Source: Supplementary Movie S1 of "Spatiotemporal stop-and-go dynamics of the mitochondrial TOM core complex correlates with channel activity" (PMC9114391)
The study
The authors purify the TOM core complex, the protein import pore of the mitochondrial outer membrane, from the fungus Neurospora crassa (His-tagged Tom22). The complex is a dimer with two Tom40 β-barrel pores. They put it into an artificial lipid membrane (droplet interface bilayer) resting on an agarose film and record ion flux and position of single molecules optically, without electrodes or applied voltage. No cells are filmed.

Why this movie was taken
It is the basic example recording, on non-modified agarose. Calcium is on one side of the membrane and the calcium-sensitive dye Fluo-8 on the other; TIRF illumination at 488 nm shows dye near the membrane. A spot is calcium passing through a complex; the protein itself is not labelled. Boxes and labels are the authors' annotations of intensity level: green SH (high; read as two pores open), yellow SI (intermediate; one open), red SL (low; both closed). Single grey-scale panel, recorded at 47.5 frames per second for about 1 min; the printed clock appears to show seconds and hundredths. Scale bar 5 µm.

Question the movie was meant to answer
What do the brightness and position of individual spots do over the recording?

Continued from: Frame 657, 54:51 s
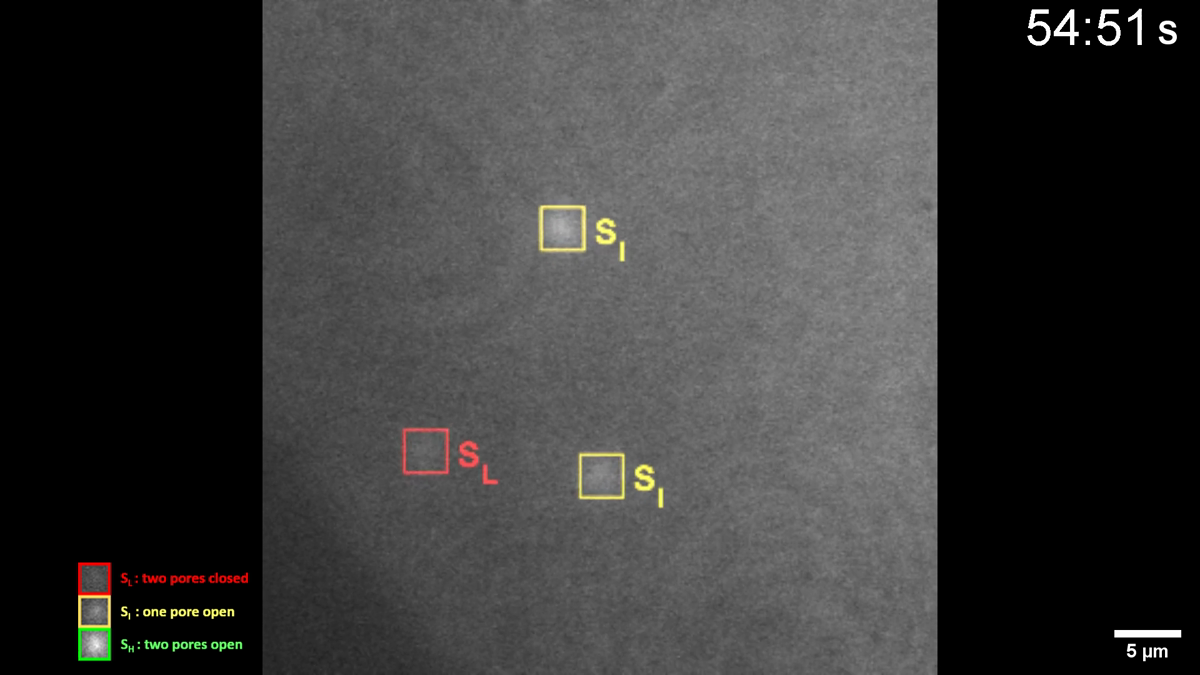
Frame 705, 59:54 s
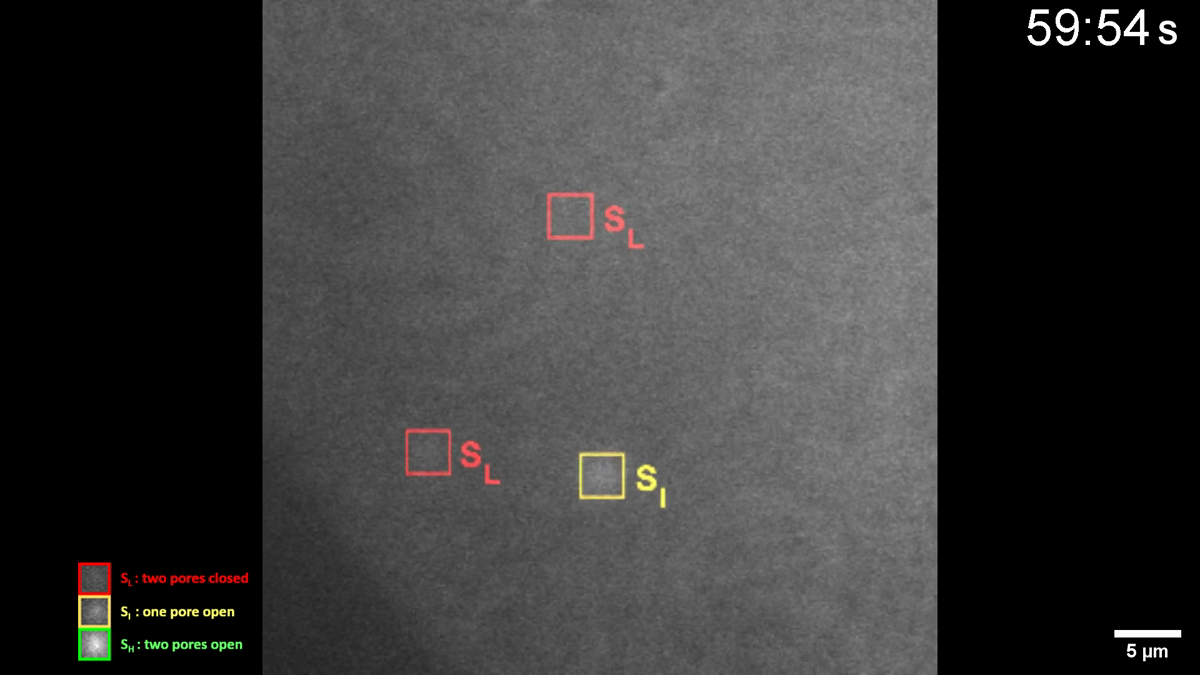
The stopped TOM core complex loses its remaining calcium flux again, so its last open Tom40 pore has probably closed once more. The intermediate spot vanishes between 54:51 and 55:03, within about 0.2 s, and the site stays near background for the remaining 5 s. The intermediate state had lasted nearly 8 s, broken once by a short dip, against about 9 s the first time, so while held this complex alternates between one pore open and none, without applied voltage. Steady flux through the one-pore complex again argues against bleaching or a lost gradient.

The dark complex's marked position jitters and ends with a shift of about 1.1 µm, but the averaged residual signal stays within about 0.1 µm of the resting place until just before the last look. The shift is therefore probably localization error on almost no signal; a loosening of the hold at the very end cannot be checked.

Over the minute, high flux came mostly with wandering, the sampled dips came with pauses or short steps, and the lasting closures came with arrest. That fits agarose contact favouring closure, but the stall at nearly full flux shows the link is loose, and one mobile molecule cannot prove cause.

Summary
Single TOM core complexes in an artificial bilayer let calcium run down its gradient through open Tom40 pores; Fluo-8 reports the flux, and no voltage is applied. One complex wandered for about 25 s at roughly 0.7 µm²/s, mostly at high flux (probably both pores open). It dipped to about half flux near 00:56, 12:44, 20:31 and 21:34, recovering within about 1 s. Between 24:44 and 24:57 it stopped and fell to intermediate flux. It then stayed within about 0.1 µm of one place while flux went to low (34:13), briefly intermediate (37:47-38:13), low, intermediate (from 47:03, with a short dip near 51 s), and low again from 55:03. A faint residual signal shows that it was still there when dark. A second complex held intermediate flux and its position all minute, except for one look at 32:06 when it went dark; this argues against bleaching or a lost gradient. A third stayed at a faint, leak-like level. The likely account is that thermal diffusion carries the complex until something, probably agarose contact, holds it and favours closure. Pore counts remain interpretations of brightness, and reversible blockage is not excluded.

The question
Largely answered for one molecule. Brightness switches reversibly between three levels, and position alternates between wandering and arrest. High flux accompanies most movement (00:00, 03:03, 15:03, 22:00); intermediate and low flux accompany lasting arrest (30:12, 38:25, 54:51, 59:54). At 12:44-13:22 the half-flux dip and a full stop began and ended together, within 0.2 s, as did the final arrest and closure. The link is still loose: the complex stalled for about 1 s near 07:15-08:06 with only about 12% less flux, and at 20:31 a pore reopened before it moved off. Positions marked in the dark state follow noise. Looks 0.2 s apart cannot establish order, and one switching molecule cannot establish cause. Other recordings by the authors fit a role for contact: Tom40 without its partner subunits keeps moving and stays open, and on Ni-NTA agarose, which grips the tagged Tom22, most complexes sit still at intermediate flux.

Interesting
1. Lasting closure seems stepwise. The held complex went from high through intermediate to low, then switched between intermediate and low, never regaining full flux. The two Tom40 pores may gate separately, with contact preventing only the fully open state. The authors' frame-by-frame trace of this molecule also shows momentary near-dark readings near 1.8, 8.2 and 24.2 s, before the lasting arrest, so both pores may sometimes shut almost together. Moderately sure; dwell-time analysis of many molecules at full rate would test it.

2. Intermediate flux is not one fixed value. The held complex's open level sank by about 15%, then stepped up near 30:38, and it outshines the steady complex by a third or more, while half of its own high-state signal matches its intermediate one. Conductance may vary with strain, or a pore may close partly; brighter illumination at its site explains some of the difference between complexes. Low confidence; calibrate against illumination maps and single-pore Tom40.

3. Arrest alone may not set gating. The steady complex conducted while apparently held, closing only for one look; the other spent long periods shut. Contact site or orientation could matter. In simulations by others, restraining one end of Tom22 narrows a Tom40 pore (PMC12648644). Speculative here; truncate Tom22, or tether complexes in defined orientations, and compare closure rates.

